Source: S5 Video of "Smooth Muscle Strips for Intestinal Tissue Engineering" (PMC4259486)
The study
The authors culture minced strips of intestinal smooth muscle (circular and longitudinal layers together) from 3-5 day old Lewis rat pups, and compare them with enzymatically dissociated smooth muscle cells, as material for engineered intestine.

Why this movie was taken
It is part of the drug-response tests at day 14 of culture. A muscle strip culture was incubated for 1 hour with the calcium indicator Fluo-4 Direct plus 150 µM atropine (cholinergic antagonist); carbachol (cholinergic agonist, 3 µM solution) was then added. A companion movie shows carbachol without atropine. Single panel, processed in MATLAB: every 4th video frame was kept and the first image subtracted. Mid-gray is no change from the first image, black is increased and white decreased indicator intensity; movement or anything shifting in the field can also give black or white. Figure magnification is 100x; no scale bar or clock is printed. The frame interval and the frame at which carbachol was added are not given.

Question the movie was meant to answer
How does the calcium signal in the cultured muscle strip behave with atropine present, before and after carbachol is added?

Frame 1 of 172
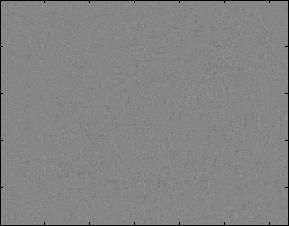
The system is a piece of neonatal rat intestinal muscle, kept for 14 days as a minced strip so that circular and longitudinal smooth muscle cells stay together, probably with some interstitial cells of Cajal (ICC) and enteric neurons and glia among them. In intact gut, ICC generate pacemaker depolarisations that spread through electrically coupled cells. Smooth muscle L-type channels then admit calcium, which activates calmodulin and myosin light-chain kinase to drive contraction. Acetylcholine strengthens this rhythm, largely through M3 receptors, Gq and IP3-triggered calcium release, with M2 receptors assisting.

Carbachol mimics acetylcholine, while atropine competitively occupies the muscarinic receptors. At 150 µM against 3 µM carbachol, atropine should block that route almost completely but leave intrinsic pacing largely intact. The experiment therefore asks whether the strip cycles calcium without muscarinic input, and whether carbachol can still change that activity.

The strip is now at its reference state: Fluo-4 shows no coherent rise or fall anywhere, and no cell outlines or moving edges emerge from the near-uniform field. Because the first image is subtracted, this flatness is expected and cannot show whether resting calcium is high or low, or whether the muscle is quiescent. The fine texture is compression noise, not calcium sparks.

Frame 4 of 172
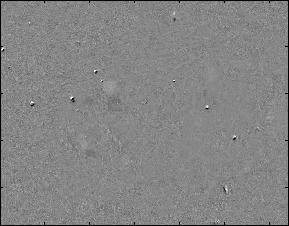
The muscle still shows no calcium transient. A pacemaker-driven event in coupled smooth muscle should raise Fluo-4 across whole cells or bundles, but the sheet stays near baseline, with only fine noise. Silence over so few frames could simply be the gap between cycles, so it does not show that atropine has stopped the rhythm.

What has changed is position. Small fluorescent bodies, probably rounded or dead cells and debris, each leave a loss of signal beside an adjacent gain, the signature of a bright object moving a short way rather than of calcium entering a cell. Fainter, blurred pairs are separated further, as expected if out-of-focus material floats in the medium and drifts faster. The sharp bodies move mostly the same way but lean slightly inward from opposite sides, so a weak tissue pull on attached ones cannot be excluded. The lack of shifting muscle edges makes contraction less likely than fluid drift, and nothing here identifies carbachol addition.

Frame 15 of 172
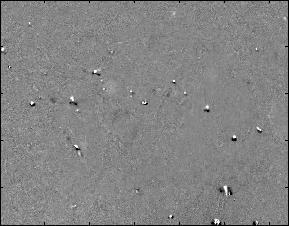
A rounded group of cells near the centre may give the strip's first calcium rise under atropine. At frame 6 Fluo-4 climbs in a single step across a small disc, strongest along its rim; the ring strengthens to about frame 8, stays where it formed and fades almost to its starting level by 15. Fast onset, slow decline and a fixed outline suit calcium entering or being released in coupled cells and then being pumped out, perhaps paced by ICC, which would not need muscarinic input. A fixed object passing briefly through focus remains possible, and one event shows no rhythm. The surrounding sheet stays flat, so the rise is confined to the disc.

The sharp bodies only creep for most of the interval. Within the last couple of frames, widely separated ones shift together: two on the left gain a sideways component, and others develop paired loss and gain. These unequal shifts could come from a twitch, a bump or fluid added to the dish; recoil or repetition would favour contraction.

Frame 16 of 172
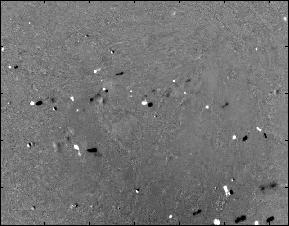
The culture has been mechanically disturbed, very abruptly, and Fluo-4 rises across the whole field in the same step. Between two consecutive retained frames most bodies jump toward the right, leaving losses of signal at their old sites and gains well apart from them. Several gains are stretched or doubled along the travel direction, so those bodies are probably still moving, and one elongated body has swung round.

Neighbours travel very different distances while some small bodies hardly shift. A contracting sheet should instead carry neighbours smoothly toward a shortening region. Medium flow over loosely tethered or floating cells therefore fits better than the twitch I considered at frame 15. Carbachol addition could cause this, but so could a bump, or muscle contracting elsewhere and stirring the medium.

The broad gain is strongest below the centre and weaker toward the edges, with no cell or bundle outlines. It appears at the very moment of the disturbance, so a focus, light or background change caused by it is at least as likely as an early calcium rise. The disc that rose at frame 6 does not brighten with it.

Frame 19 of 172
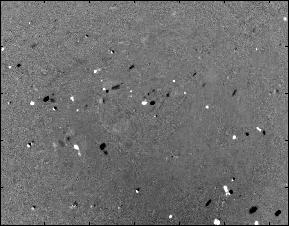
The muscle appears to stay mechanically quiet while the medium carries loose cells and debris over it. Most mobile bodies go further from their starting sites in a single step, now up and to the right, and none recoils. Large bodies near the bottom edge travel far, while several small bodies among them stay beside their original sites. A twitch should drag attached neighbours together and then let them relax, so this split between carried and anchored bodies strengthens the flow explanation and makes my frame 15 twitch less likely. Images repeat in near-identical pairs here, so the abruptness I described at frame 16 is partly a sampling effect.

The field-wide Fluo-4 gain holds and deepens a little at frame 18, still strongest below the centre. It neither spreads as a wave nor outlines muscle cells or bundles, so a slow calcium rise remains possible but a focus or background shift fits at least as well. The flow could come from carbachol addition, but no muscle response identifies that moment.

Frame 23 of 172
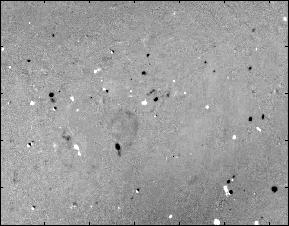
The field-wide Fluo-4 gain collapses under atropine. In two steps, at frames 20 and 21, the whole field loses signal, and by 23 it lies clearly below its starting level; the fall is about twice the preceding gain, with the lower right lagging. Smooth muscle clearing calcium through SERCA and plasma-membrane pumps should dim by cell or bundle and return toward baseline, not far past it everywhere. This weakens the slow calcium rise I kept open at frame 19. Added solution diluting dye in the medium is one guess that would fit, alongside a focus or illumination shift.

The rounded group of cells that rose at frame 6 is rising again: a ring re-forms at the same site and gains signal while its surroundings lose it. Return to one fixed place makes a passing floating body unlikely and favours a second local calcium rise, although the moving background blurs its onset.

Mobile bodies continue rightward, many also upward, but in shorter steps, and become compact as they slow. The central doublet swings as it travels, as a loosely held cell pair would, while several small neighbours stay put. Carbachol addition remains unidentified.

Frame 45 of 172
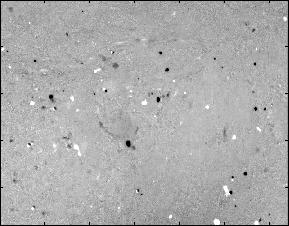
The rounded group of cells completes its second Fluo-4 rise and begins a third. The ring fills into a disc, peaks at about frame 28, drains in place until about 41, then rises again within a couple of frames at 42–43. The three rises begin near frames 6, 21 and 42, always at the same site with a fixed outline. Slow intrinsic calcium cycling under atropine is now a serious possibility. The second rise is the largest, roughly twice the others, and follows the jolt; carbachol acting on the cluster could enlarge it, but so could a small shift or refocusing of the cluster, whose right side gains most.

Elsewhere the strip stays uncoordinated. The field keeps losing signal until about frame 40, with no cell outlines, as bleaching, dye dilution or background change could do. A faint round patch also comes and goes at the right edge around frames 28–36.

Mobile bodies creep rightward in shrinking steps without the return stroke of a relaxing twitch, and the large doublet comes to rest just below the disc. Thin curved edges now persist beside the disc and across the upper field, perhaps muscle strands shifted slightly. None of this identifies carbachol addition.

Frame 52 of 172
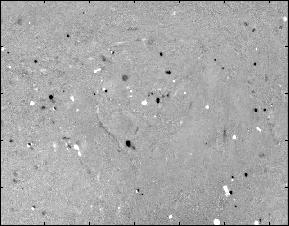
The rounded group of cells finishes its third Fluo-4 decline, draining in place to its resting level by about frame 50, as cells clearing calcium would. No new rise starts and nothing spreads into the muscle around it. The rest of the field only drifts slightly back up from its low.

Residual movement belongs mainly to the medium, whose slow current has turned downward. Blurred bodies above the muscle, at upper left and upper centre, travel steadily down and right, while many sharper ones creep only slightly downward and the large body below the disc has stopped. This gradient, fastest in out-of-focus material, suits weak circulation. A relaxing strip could also reverse the earlier upward drift, but should move attached bodies at least as much as floating ones.

The edge below the disc lengthens gradually toward the stopped body, and a faint arc stands to its right. Together with the upper arc they hint at the border of a rounded tissue mass, probably shifting by slow tension, settling or focus drift. The slow, one-way change, without calcium rising along it, argues against a phasic contraction.

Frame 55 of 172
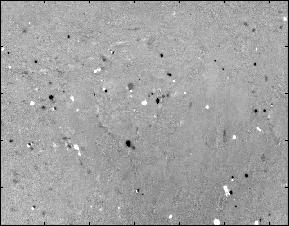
Fluo-4 rises across the whole field in one step at frame 53, the first broad gain since the jolt. It is strongest left of and below the centre, holds through frame 54 and is about half gone by 55. Small fixed patches at the lower left gain about one and a half times as much as their surroundings. Cells there could be raising calcium together, but any brightening of the light would also show most in structures that already hold more dye. The gain appears everywhere at once, without a travelling front, so it does not demonstrate a calcium wave. The earlier gain at frame 16 did not pick out these patches, and this one comes without a fresh jolt, so the two probably differ in cause.

The rounded group of cells does not start a rise here, so the broad gain and its cycle are separate.

The edge below the disc loses contrast, first at its end nearest the large body, so the one-way change I described at frame 52 was not sustained. The large body does not move, which argues against relaxation. The blurred bodies continue down and right, well ahead of their slowly creeping sharper neighbours. Nothing marks carbachol addition.

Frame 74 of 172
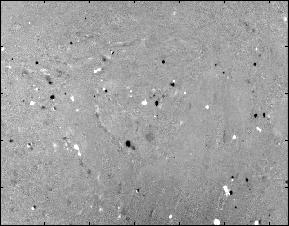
The rounded group of cells rises a fourth time under atropine: Fluo-4 steps up at its site at frame 60 and eases back by about 67–72, faintly but in the same place and with the same fast onset and slow decline. Its rises now begin near frames 6, 21, 42 and 60, roughly 18 frames apart on average. Such spacing is what slow intrinsic pacing, perhaps by ICC within the cluster, would give; a passing floating body would not keep returning. The rise stays confined to the cluster, so the surrounding muscle is not visibly paced.

The medium keeps circulating. The blurred bodies from upper left and above the centre travel far down and right, straight past stationary sharp bodies. Many sharp bodies creep downward much less, and the large body beside the thin edge stays put, so material floats at different heights over still tissue.

The thin edge fades steadily to about frame 63 and only partly returns, without moving; its changing visibility does not show contraction. Fluo-4 strengthens faintly across the lower centre, without cell outlines or a front, so a background change remains likely there. Nothing marks carbachol addition.

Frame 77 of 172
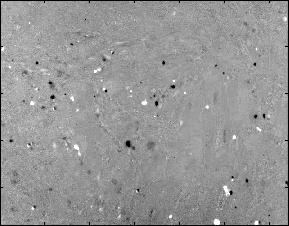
The muscle shows another brisk, broad Fluo-4 gain, like that at frame 53. Between frames 74 and 75 signal rises across the whole field, about two to three times more on the left than on the right. Several roughly cell-sized patches at the lower left gain over one and a half times as much as their surroundings, at the sites that stood out at 53. The gain holds through frame 76, and less than half is lost by 77; the patches soften but do not vanish.

Fast onset, slower decline and recurring fixed sites suit calcium rising in cells of that region and then being pumped out. A change in light or focus would also reveal bright structures in the same way, and the gain appears everywhere at once rather than travelling. The rounded group of cells is still at rest at frame 75, so this broad event is not simply its cycle spreading outward.

No edge or anchored body visibly shifts, so contraction is not shown, and the floating disc beside the large body keeps drifting down. Carbachol addition remains unidentified.

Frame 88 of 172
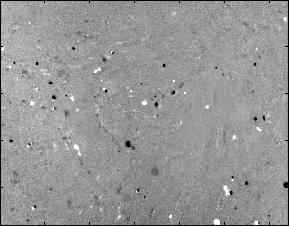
The rounded group of cells rises again, weakly: Fluo-4 gains at its site from about frame 77 to 79, mostly on its right side, and drains back by about 86. This fifth rise comes about 18 frames after the one at 60, so the cluster is keeping time under atropine. The muscle around it does not follow.

The broad gain of frame 75 drains away until 86, without a travelling front, and a smaller field-wide gain appears at 87. The lower-left patches stay faintly visible in place throughout. Cells clearing calcium slowly could do this, but so could fixed bright structures under changing light.

The medium keeps flowing. The floating disc sinks steadily past the stationary large body, and another blurred body separates from a sharp cell at the left and drifts down and right. Some sharp bodies creep downward too, while anchored ones hold still.

The curved border is weak and broken around frames 79–81, then sharpens again without moving, so contraction is not shown. Nothing marks a carbachol response.

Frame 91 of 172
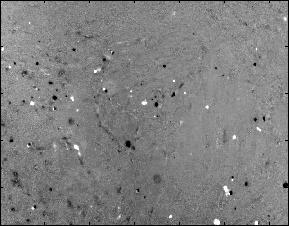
The muscle now shows the largest Fluo-4 step of the recording so far. Between frames 88 and 89 signal climbs over the whole field, about twice as much on the left and below as on the right; recovery has only begun by 91. The same lower-left patches gain about one and a half times as much as their surroundings, joined by thin strands beside the elongated body and by the curved border. Cells there could be raising calcium together, and repetition at the same sites supports that, though the strands' cell type is unknown.

The alternatives stay strong. The gain appears everywhere in one step with no front, and brighter light would pick out the same dye-rich structures each time. The broad gains at 53, 75 and 89 are separated by 22 and 14 frames, so they have no steady rhythm, and they do not match the roughly 18-frame cycle of the rounded cell group, which starts no rise here.

Anchored bodies and the border do not shift, so contraction remains undemonstrated; floating discs simply keep drifting downward, without a new jolt. Carbachol addition is still unidentified.

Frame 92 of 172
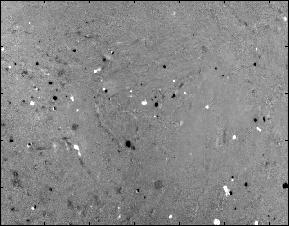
The strip is coming down from the frame 89 gain. Fluo-4 falls over the whole field in this one step, by about a quarter of that gain, and the lower-left patches soften without moving, as cells pumping calcium back into stores and out across the membrane would. The fall is nearly even across the field, so returning light or background fits at least as well as clearance by particular cells.

The curved border also loses some contrast, while the strand below the elongated body stays faintly visible in place. The two do not fade together, so they need not share one calcium signal.

The rounded group of cells is quiet. Its last rises began near 60 and 78, so regular pacing predicts the next near frame 96, whatever the broad field does.

No anchored body shifts, so contraction is still not shown. The two blurred discs move down and slightly right by similar steps, well ahead of the creeping sharp bodies, so the medium still flows over still tissue. Nothing marks carbachol addition.

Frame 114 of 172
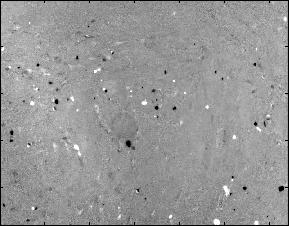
The rounded group of cells passes the rhythm test. Fluo-4 jumps in its rim at frame 96, fills the disc by about 99 and drains by 106; the disc jumps again at 113 and is still raised at 114. The two rises are 17 frames apart and keep the spacing of those near 42, 60 and 78. They recur at one fixed site with a fast rise and slow fall, so slow intrinsic calcium cycling under atropine is now the best explanation. Refocusing would have to repeat on the same schedule while leaving neighbours unchanged. ICC driving coupled smooth muscle could do this; cultured gut-muscle spheroids rich in ICC contract every 13–20 s (PMC12373395, chick). Enteric neurons or glia are alternatives.

The surrounding muscle does not follow. After a small broad gain at frame 94, the field drains slowly through 114 and the lower-left patches fade in place, as calcium clearance, bleaching or a background change could do.

Anchored bodies and the curved border stay put through both rises, so the cluster's cycling produces no visible contraction. Floating bodies drift down and right. No carbachol response is identifiable.

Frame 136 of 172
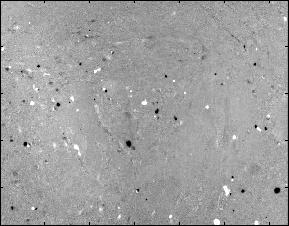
The rounded group of cells keeps its rhythm under atropine. Fluo-4 drains from the disc by about frame 119, stays low, then rises again at 131, 18 frames after the rise at 113. By 136 it is still partly raised, with a small strong spot near its upper edge. The cycle stays confined to the cluster: no front enters the surrounding sheet, whose signal continues its slow, even decline.

A thin strand at the upper right keeps gaining signal gradually, having been faintly visible already near frame 92, and a small bead appears at its lower end at about 125. It could be a muscle or ICC process, or a neurite, raising calcium. With no front travelling along it and no return toward baseline, slow displacement or refocusing remains as likely.

Floating bodies are not all going down and right: those at the left do, central ones sink, and the large lower-right body moves left. Inward tissue pull might cause such convergence, but the large central body and border stay put and close neighbours move unequally, so circulating medium fits better. Neither contraction nor a carbachol response is shown.

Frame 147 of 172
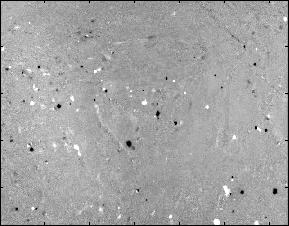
The rounded group of cells finishes the decline of its frame 131 rise. Fluo-4 drains from the disc to its resting level by about frame 141 and stays there, as it did between earlier rises. That repeated return to rest fits calcium clearance within a cycle better than bleaching or steady focus drift, which would not reverse each time. On the spacing so far, another rise is due near 149.

The muscle outside stays quiet under atropine, with no Fluo-4 rise spreading through cells or bundles. The strand below the elongated body fades in place. The thin upper-right strand and its bead hold their gain, unlike a brief transient.

The curved border weakens and now shows mainly a thin line of lost signal, in the same place. Slight displacement or refocusing suits it better than calcium, since it does not cycle with the disc.

Flow over the tissue continues: loose bodies at the left move right and down, central ones sink, and the large lower-right one creeps left, while anchored neighbours stay put. Neither contraction nor a carbachol response is identifiable.

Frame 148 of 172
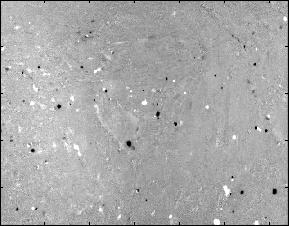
The left part of the strip loses Fluo-4 in a single small step, with no matching change in the centre or right. The fall covers much the same territory as the gain at frame 89 and is strongest at some of the lower-left patches that gained then. Calcium clearance through SERCA and plasma-membrane pumps should be more gradual, so a small change in light, or the fine grain being redrawn at the same moment, is likelier. Since an abrupt regional step can evidently occur in the downward direction too, the gains at frames 53, 75 and 89 are weaker evidence for calcium cycling than their fast rise and slow fall suggested. The rounded group of cells does not take part, so its separate rhythm is unaffected by this doubt.

The thin upper-right strand looks more broken while its bead persists; this could be image quality rather than a process losing calcium.

Anchored bodies and the curved border stay put. One loose body at the left moves right and down, and central ones sink slightly, as in continuing flow. Neither contraction nor a carbachol response is shown.

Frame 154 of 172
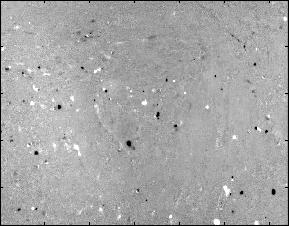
The rounded group of cells rises on schedule under atropine. Just above the stationary large body, Fluo-4 steps up at frame 150, 19 frames after the rise at 131, and holds a faint gain through 152–154. Rises near 60, 78, 96, 113, 131 and 150 now keep a spacing of 17–19 frames, which is what regular pacing by ICC or another intrinsic oscillator would produce. No front leaves the cluster, so the muscle around it still shows no coordinated transient.

The curved border beside it loses part of its thin line of lost signal over the same interval. It has not done so at every rise, so a small focus or tissue shift probably accounts for the border without accounting for the disc.

The thin upper-right strand is again continuous with its bead by about frame 152 without moving. Its broken look at frame 148 was therefore probably loss of image quality, not a process losing calcium.

Loose bodies keep drifting: those at the left go right and down, central ones sink, and the large lower-right one creeps left. Anchored neighbours hold still, so neither contraction nor a carbachol response is shown.

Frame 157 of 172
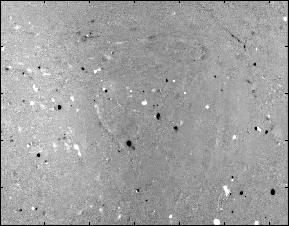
The strip gives another brisk, broad Fluo-4 gain under atropine. In the single step to frame 155, signal rises across the centre, lower centre and right, including the site of the rounded cell group, then loses about half of the gain by 157. At the same moment a curved edge emerges in the upper centre and the thin upper-right strand shows further along its length. Fast onset with slower recovery suits calcium release or entry followed by pumping.

Unlike at frames 75 and 89, however, the left side and most of its lower-left patches do not join in, so the same cells are not cycling together. The broad gains are also unevenly spaced, at 53, 75, 89 and 155. With no travelling front, a focus or illumination change remains at least as likely.

The cluster is already partway through the rise that began at 150 and starts no new one here, so the broad step neither triggers nor resets its cycle.

Anchored bodies hold still while loose ones continue their drift, without a fresh jolt. Contraction and carbachol addition remain unidentified.

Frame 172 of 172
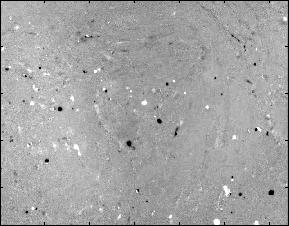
The rounded group of cells is still cycling as the recording ends. Fluo-4 in the disc drains back to rest by about frame 162–169, then jumps at 170, 20 frames after the rise at 150. About ten rises, averaging 18 frames apart, have come from this one site, so slow intrinsic calcium cycling persists under atropine. ICC pacing coupled smooth muscle is a good candidate, although the cells are not identified. Nothing spreads beyond the cluster, and no edge or anchored neighbour shifts with it, so contraction is not shown.

The broad frame 155 gain eases without recurring. The upper-right strand keeps slowly gaining without a travelling front, so displacement or refocusing remains as likely as calcium entering a process. Loose bodies still drift down, several also rightward, and one right of centre turns from compact to slender, as a tumbling cell would.

The frame 15–19 jolt remains the likeliest moment of carbachol addition, though unproven. In the companion movie without atropine, a similar jolt is followed within about ten frames by strong gains in many separate cells and rounded masses, which then shrink. No such response follows here, as muscarinic block predicts.

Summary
In intestinal muscle, ICC pace electrically coupled smooth muscle cells. L-type calcium entry then drives contraction, and acetylcholine strengthens this through muscarinic receptors, which atropine should block here.

Times are frame numbers, since no clock is given. A rounded group of cells near the centre raises Fluo-4 again and again in place: rises begin near 6, 21, 42, 60, 78, 96, 113, 131, 150 and 170, about 18 frames apart, each except the blurred second one fast to rise, and slow to fall. No front leaves it. At 15–19 loosely held cells and debris are swept rightward and upward while anchored neighbours stay put. They never recoil, so medium flow fits better than a twitch. The flow eases by 45, then turns mostly downward and continues to 172.

Broad steps affect most of the field. Fluo-4 rises at 16–19, falls well below its start by 23, and rises briskly at 53, 75, 89 (the largest) and 155, unevenly spaced and without a front. A left-sided drop at 148 shows that abrupt regional steps need not be calcium. No contraction is demonstrated.

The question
Before the likeliest time of carbachol addition (the jolt at 15–19), the strip shows one local calcium rise in the rounded cell group and an otherwise flat sheet. Afterward that group keeps cycling about every 18 frames to the end, and no organised wave or contraction appears. Atropine therefore leaves intrinsic cycling intact. In mouse intestine, atropine likewise lowers but does not abolish ICC calcium transients (PMC5889480).

In the companion movie without atropine, a similar jolt is followed within about ten frames by strong gains in separate cells and rounded masses, which then shrink. At the same threshold, gains cover about 20–30% of the field there and about 2% here, mostly drifting bodies. This supports muscarinic block, though the fields differ and this one has less tissue in compact masses. The addition is unmarked here, and one cycle before the jolt is too few to test whether carbachol changed the rate. The broad gains at 53, 75, 89 and 155 could be calcium, but light, focus or background changes explain them as well.

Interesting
First, the rounded cell group behaves like a pacemaker. A ring-shaped body in the authors' drug-free rhythmic movie also rises every 19–20 frames, so the two may share an oscillator if the frame intervals match. Confidence is high that the rhythm is real, because it is confined to this site and absent from comparison sites, but only moderate that ICC drive it. Staining for KIT, smooth muscle actin and neuronal tubulin, then nifedipine, store depletion and tetrodotoxin, would test this.

Second, the cluster's rise near frame 28 is about twice the others and follows the jolt. Carbachol could have acted through nicotinic receptors on enteric neurons, which atropine does not block. Confidence is low, because displacement or refocusing by the flow could enlarge it. A vehicle addition and hexamethonium would separate these.

Third, small lower-left patches gain about one and a half times as much as their surroundings at 53, 75 and 89, but not at 16. They may be cells sharing calcium transients. Confidence is low, because brighter light would pick out the same dye-rich cells. Raw intensities with a calcium-insensitive dye would decide. The upper-right strand, which gains slowly from about 55 to 172, needs the same control.

